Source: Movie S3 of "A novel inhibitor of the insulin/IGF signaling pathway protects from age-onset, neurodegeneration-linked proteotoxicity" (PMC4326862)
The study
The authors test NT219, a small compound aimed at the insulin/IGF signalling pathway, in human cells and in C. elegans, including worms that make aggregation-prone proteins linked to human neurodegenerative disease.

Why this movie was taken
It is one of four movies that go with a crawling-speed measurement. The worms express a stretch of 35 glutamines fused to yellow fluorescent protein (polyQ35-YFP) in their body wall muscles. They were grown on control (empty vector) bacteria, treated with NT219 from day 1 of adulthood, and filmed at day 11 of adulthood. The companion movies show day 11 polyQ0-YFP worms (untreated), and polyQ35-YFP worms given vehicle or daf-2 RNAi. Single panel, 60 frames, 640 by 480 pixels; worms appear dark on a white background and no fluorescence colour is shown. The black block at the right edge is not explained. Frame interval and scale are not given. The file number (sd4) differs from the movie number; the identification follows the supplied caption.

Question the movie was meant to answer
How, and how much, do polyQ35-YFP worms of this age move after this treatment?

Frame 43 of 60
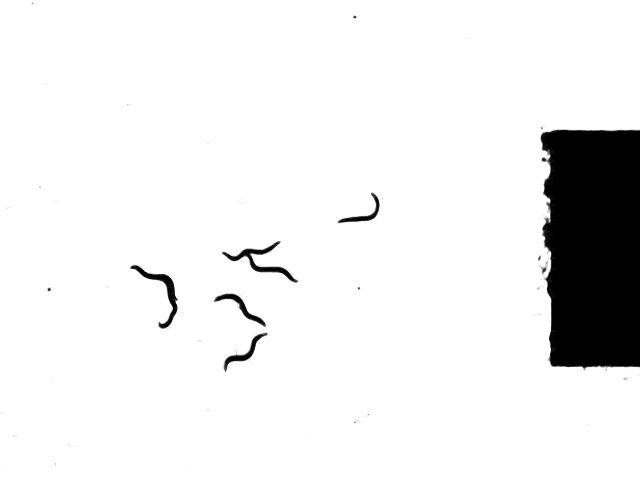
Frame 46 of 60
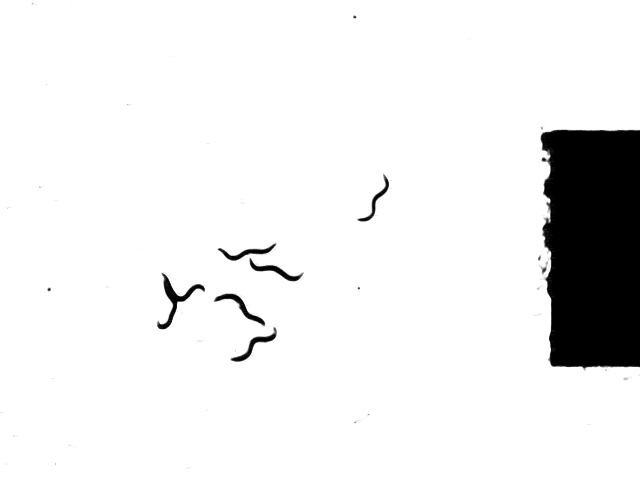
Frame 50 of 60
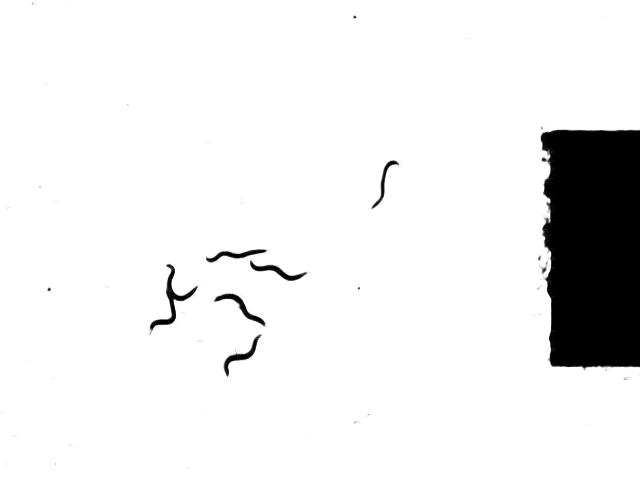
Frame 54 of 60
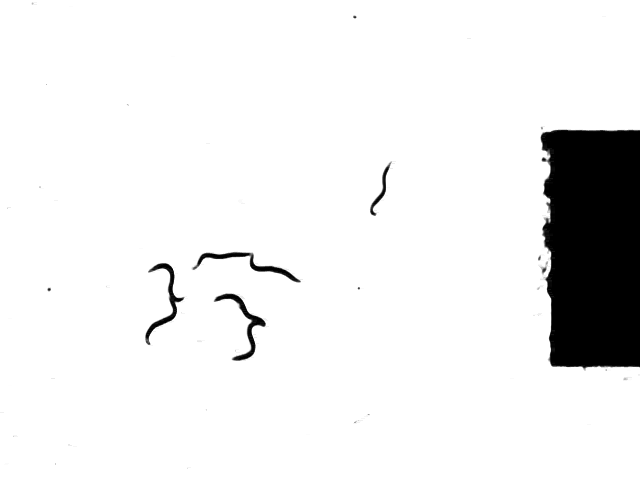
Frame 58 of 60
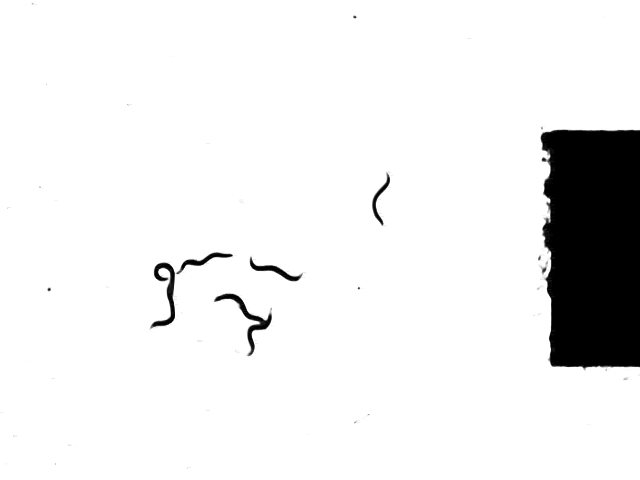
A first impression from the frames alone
A worm that mostly flexed one tip switches to whole-body crawling in both directions. Seen: for about the first 40 frames this worm mainly swings its upper tip over a rather rod-like rear and creeps slowly. From about frame 42 its lower end bends deeply, it breaks contact with the middle worm, and it then crawls in bouts led by either end (44-46, 49-51, 53-58). Inference: its muscle and wave circuit could drive crawling all along, so low or gated motor drive, rather than lost contractility, may explain its earlier slowness. If so, crawling speed in aged polyQ35 worms mixes behavioural state with muscle proteotoxicity, and a treatment could raise speed by changing arousal alone. The switch happens while the worm is leaving contact, so a mechanical trigger is also possible.

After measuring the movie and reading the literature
Slow worm starts crawling as it leaves neighbour
One old, drug-treated worm carrying a clumping protein in its muscles swung mainly its head for 40 frames while resting against or near a neighbour, then backed off and moved about four times faster, so it could still make full crawling waves, but whether touch, a spontaneous change of state or being freed caused the change is untested.

What could not be tested comes first. No stimulus was given, aggregates were not imaged, and this is one worm and one switch. The cause is therefore open.

The observation itself holds. I traced the lowest worm through all 60 frames. Bends begin at its upper tip, taken as the head. Through frame 41 the head swings, the waves fade near mid-body, and the rear third moves 1.3 px per frame. Afterwards the rear third moves 5.8 px per frame, rear bending doubles and waves run the full body length. The worm backs up (41-43), goes forward (43-47), backs up (47-51) and goes forward again. The rear is clear of the neighbour at the switch, and the whole worm is isolated in 43-52. One correction: in frames 1-3 its rear was already bent as deeply as later, although it barely moved.

So this worm had not lost the ability to make crawling waves. That low drive explains frames 4-40 is inference. The switch coincides with leaving a motionless neighbour, against which its head lay in frames 36-41, and backing off head contact is a known response. Three measurements weaken that reading. Contact lasted at least six frames first. A second contact from frame 53 gave no prompt reversal. The second reversal began without contact.

I then searched every isolated track for slow-to-fast changes, with this worm as the positive control. Three more appeared: one in polyQ0, one in vehicle and one in another worm here, all at least 24 px from any other worm. The vehicle case is a short pause within a crawl and the one here is only rocking, but the polyQ0 worm clearly stops and restarts. None was found in daf-2 RNAi tracks, although one touching worm there breaks away. Contact is thus not required, and the change is not specific to polyQ or the drug. I put touch at 45% and a spontaneous change at 38%.

On the treatment, vehicle tracks were active 9% of the time and NT219 tracks 40%, while speed when active was 9.5 against 12.0% of body length per frame. This is one plate each, vehicle activity comes essentially from one worm, and still worms may simply have failing muscle. It cannot support an effect of the drug on arousal.

The paper reports average speeds only (Fig. 4C, Table S1) from one-minute recordings. That spontaneous speed mixes willingness with ability is already published for ageing worms. What remains new is a single clear example in an aged polyQ35 worm, and a reason to score active time and speed within bouts separately.

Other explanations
1. Spontaneous change of state, contact incidental, ~38%. For: 3 of 3 other detected switches are contact-free, including in polyQ0 with no aggregating stretch and vehicle. Against: onset and release of contact fall within about one frame; two of those three are weak (short pause, rocking).
2. Mechanical: head pinned or adhering, then freed, ~13%. For: body static in 36-41; the daf-2 pair also moves on separating. Against: already slow earlier, with gaps of 9 px or more in frames 21-28.
3. Muscle weakness as sole cause, ~4%; it may coexist. For: most vehicle worms hardly move. Against: deep rear bends at 1-3 and after 42.
4. Overlap artefact, <1%: rear third and isolated frames 43-52 show it.

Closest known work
Nearest, opened: PMC5484621 (Churgin 2017, WorMotel). Same: spontaneous and evoked movement measured separately in ageing worms; says spontaneous locomotion on food is a non-ideal health measure. Differs: blue light, no polyQ, no posture.
PMC4656132 (Hahm 2015, opened). Same: average on-food motility can underestimate ability. Differs: daf-2 mutant, food preference.
PMC2729924 (Walker 2009, opened). Same: nose touch evokes reversal. Differs: not aged polyQ worms.
PMC3610905 and PMC4495980 (abstracts only): behavioural states and sensory arousal.
Left as new: only a single posture-level example in an aged polyQ35 worm; no match in checks (titles and abstracts only).

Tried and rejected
Overlap artefact and duplicate frames: rejected. Neighbour pushing the worm: rejected, it is still. Switch specific to polyQ or NT219: not supported. My earlier statement that no vehicle worm goes from slow to fast: withdrawn, 1 of 6 tracks does briefly. My earlier higher weight on touch: lowered, because the other detected switches are contact-free. Automated daf-2 pair track in a check: discarded, worms merged. First version of the detector returned nothing and was rerun.

